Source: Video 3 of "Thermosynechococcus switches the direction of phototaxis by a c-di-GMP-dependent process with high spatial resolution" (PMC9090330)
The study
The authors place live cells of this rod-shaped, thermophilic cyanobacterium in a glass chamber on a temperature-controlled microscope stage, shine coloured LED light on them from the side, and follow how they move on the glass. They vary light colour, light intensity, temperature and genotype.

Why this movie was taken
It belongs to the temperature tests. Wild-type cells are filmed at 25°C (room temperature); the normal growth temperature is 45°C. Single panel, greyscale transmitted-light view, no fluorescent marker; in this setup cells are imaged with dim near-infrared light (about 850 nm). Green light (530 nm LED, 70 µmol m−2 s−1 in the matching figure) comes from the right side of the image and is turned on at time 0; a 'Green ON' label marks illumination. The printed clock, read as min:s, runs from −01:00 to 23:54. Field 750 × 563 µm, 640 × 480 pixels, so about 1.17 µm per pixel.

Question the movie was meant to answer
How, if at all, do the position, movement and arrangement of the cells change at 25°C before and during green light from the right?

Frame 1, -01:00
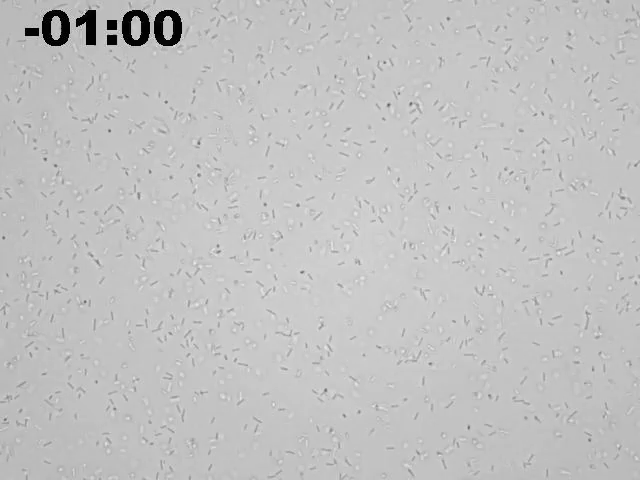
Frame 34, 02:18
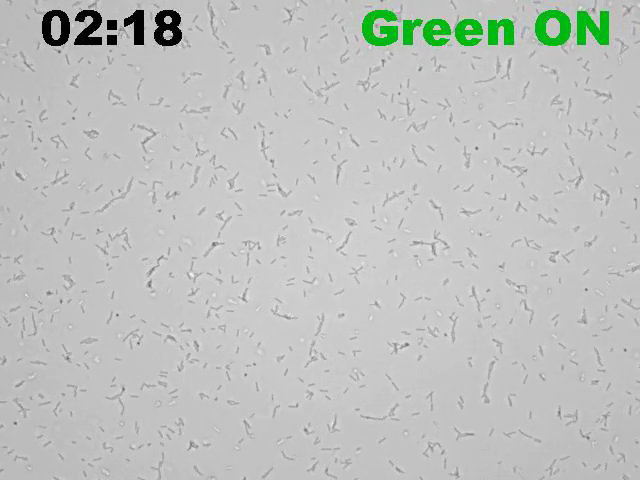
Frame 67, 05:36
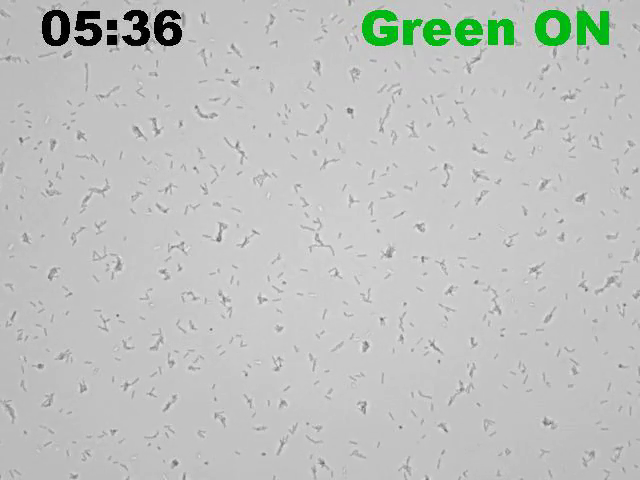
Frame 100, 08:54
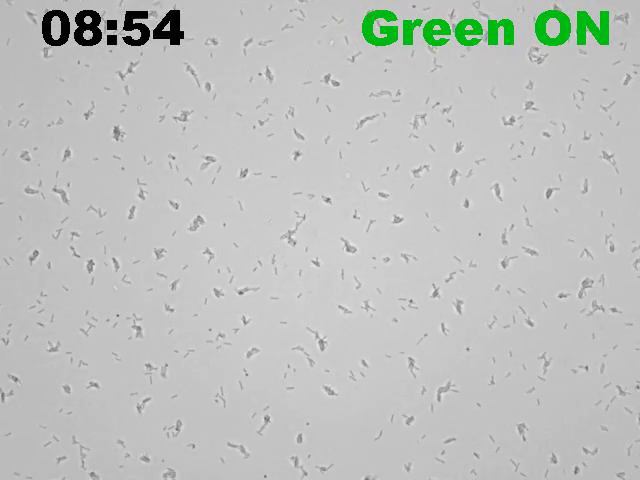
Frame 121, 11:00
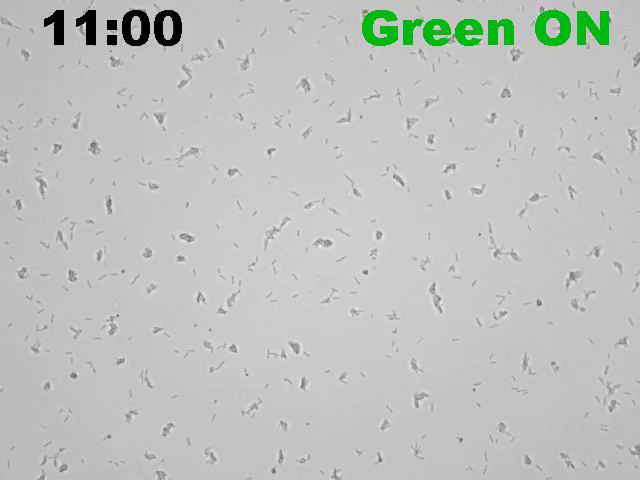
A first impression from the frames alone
At 25°C, green light alone drives cells away from the lamp, the opposite sign to that seen at 45°C. Seen: after lamp-on, clumps and most mobile lone rods move away from the lamp for over 20 minutes, at a median of about 0.15 to 0.2 µm per second, past rods that do not move. No such bias exists in the dark minute. From the study's companion movies at 45°C: green alone attracts wild-type cells and added blue reverses them. Inference: cold does not just slow the pilus motors; it changes the sign of the steering signal. Possible causes are higher cyclic di-GMP, altered photoconversion or dark reversion of a cyanobacteriochrome, or changed polar placement of pili. Lone rods show the same sign, so clumping is not needed for the reversal. The study may already report the sign; its cause is the open part.

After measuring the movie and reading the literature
At 25°C moving cells flee the green lamp
In one room-temperature movie, 175 of 215 moving lone cells and 78 of 80 moving clumps of a heat-loving cyanobacterium went away from green light that attracts this species at 45°C; this is real but already reported and plotted by the authors, who call the cause unknown.

Thermosynechococcus vulcanus crawls toward green light at its growth temperature of 45°C. Does it really do the opposite at 25°C, and is that news?

What could not be tested comes first. No movie swaps the lamp side at 25°C, steps one preparation through temperature, or films mutants in the cold, and there is one 25°C movie. The cause is untested.

The movement is real. In the dark minute, moving lone rods split 59 toward and 47 away. With the lamp on they stay undecided for nearly two minutes (104:114, then 60:62), turn at 108–180 s (34:85), and from 180 to 600 s go 40:175; clumps go 2:78. The bias lasts to the end (4:38 and 2:103). Over 180 s, 107 of 120 moving rods that stayed single went away, while 215 stuck rods shifted a median of 0.03 µm, so drift and clumping do not explain it. The claim covers movers only: most lone rods hardly move, 215 of 591 being movers at 180–600 s.

Controls agree, unevenly. At 45°C in green, moving objects go toward the lamp in video 5 (70–73% late in each on-phase, 50–54% when off) and, weakly, lone rods in video 1 (18 of 25), with clumps 89–100% toward from 60 s on. With blue added they go away (28 of 36 rods, 66 of 67 clumps); blue alone gives no significant bias, nor does a pilus-motor mutant in green.

It is not new. The paper states negative phototaxis at 25°C "due to a so far unknown mechanism", citing this movie, and Figure 2—figure supplement 3 plots −7, −19, +31 and +5 µm/min at 25, 35, 45 and 55°C. My −3.5 for all objects and −9.6 for those moving more than 6 µm bracket their −7.

"A changed sign, not only slowing" is supported; the listed causes are not tested. Raised c-di-GMP leads: a mutant with more of it flees green, and c-di-GMP genes are more expressed at 31°C. Against it, teal-green at 31°C keeps aggregation off, green gives the lowest c-di-GMP at 45°C, and clump growth at 8.9 min matches 45°C green, not green plus blue. Ten times more light does not reverse warm cells, though it weakens attraction, so a cold-lowered threshold stays open.

What is left is a mechanism the authors already flagged, and a slow onset seen once. Interest is low.

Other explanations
1) Stage or fluid drift, <1%: 215 stuck tracks have median dx +0.03 µm beside the movers, and no y bias.
2) Lamp side mislabelled or image mirrored, about 2%: caption, label and signed figure axis agree and 35°C has the same sign, but pixels cannot exclude it.
3) Lower threshold for light avoidance in the cold, about 20%: for, cold slows carbon fixation (established knowledge). Against, at 45°C the mean stays positive up to 700 µmol (+14±25), though it does fall from +31 at 70 µmol, a trend in this rival's favour. Fluence was not varied in the cold.
4) Altered photoconversion or dark reversion of a photoreceptor, about 20%: untested; could act through c-di-GMP.
5) Changed polar placement or dynamics of pili, about 10%: pili are not resolved here; untested.
6) Clumping makes the reversal, about 2%: objects that stay single for 180 s go away 107 of 120 times. In time, lone rods are unbiased up to 108 s (60:62) while clumps are 4:11, so clumps may turn slightly earlier; the numbers are too small to say.

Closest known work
PMC9090330 (source, opened in passages) is the nearest: same strain, temperature, light and movie, same sign, plotted with 35, 45 and 55°C. What this analysis adds is small: track counts split by lone rods and clumps, a 24 min time course, and an onset time.
PMC5871770 (opened in passages): same species; all ten c-di-GMP genes higher at 31°C than 45°C, and phototaxis proposed as a c-di-GMP target. No direction of movement tested.
PMC7550780 (opened in passages): Chlamydomonas with human TRPA1 turns negative at ≤15°C, wild type does not. A temperature sign switch, engineered and flagellar.
PMC12288463 (opened in passages): 2025 pilus review; passages on this species do not mention temperature.
PMC6955287 (abstract only): thermal reversion of a T. elongatus PixJ domain; no behaviour.

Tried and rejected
Drift, y bias, field position and repeated frames do not explain the bias. Clumping as a requirement was rejected. Clump fraction as a read-out of c-di-GMP was ambiguous.
Limits of the controls: at 45°C my tracker keeps few moving lone rods over 60 s. Video 1 gives 18 of 25 toward (p=0.043) and no clump tracks that long; video 4 gives 28 of 36 rods and 66 of 67 clumps away; video 2 gives 11:16 rods and 4:7 clumps, not significant. The lone-rod contrast at 45°C is thus thin in my data and leans on video 5 and the paper's plots.
Video 1's printed clock advances 1 s per frame and shows the lamp on at −00:31; I used 4 s per frame, as in video 4. Video 11's dense links are noisy, so only its lack of direction is used. One script returned nothing and was rerun in parts.

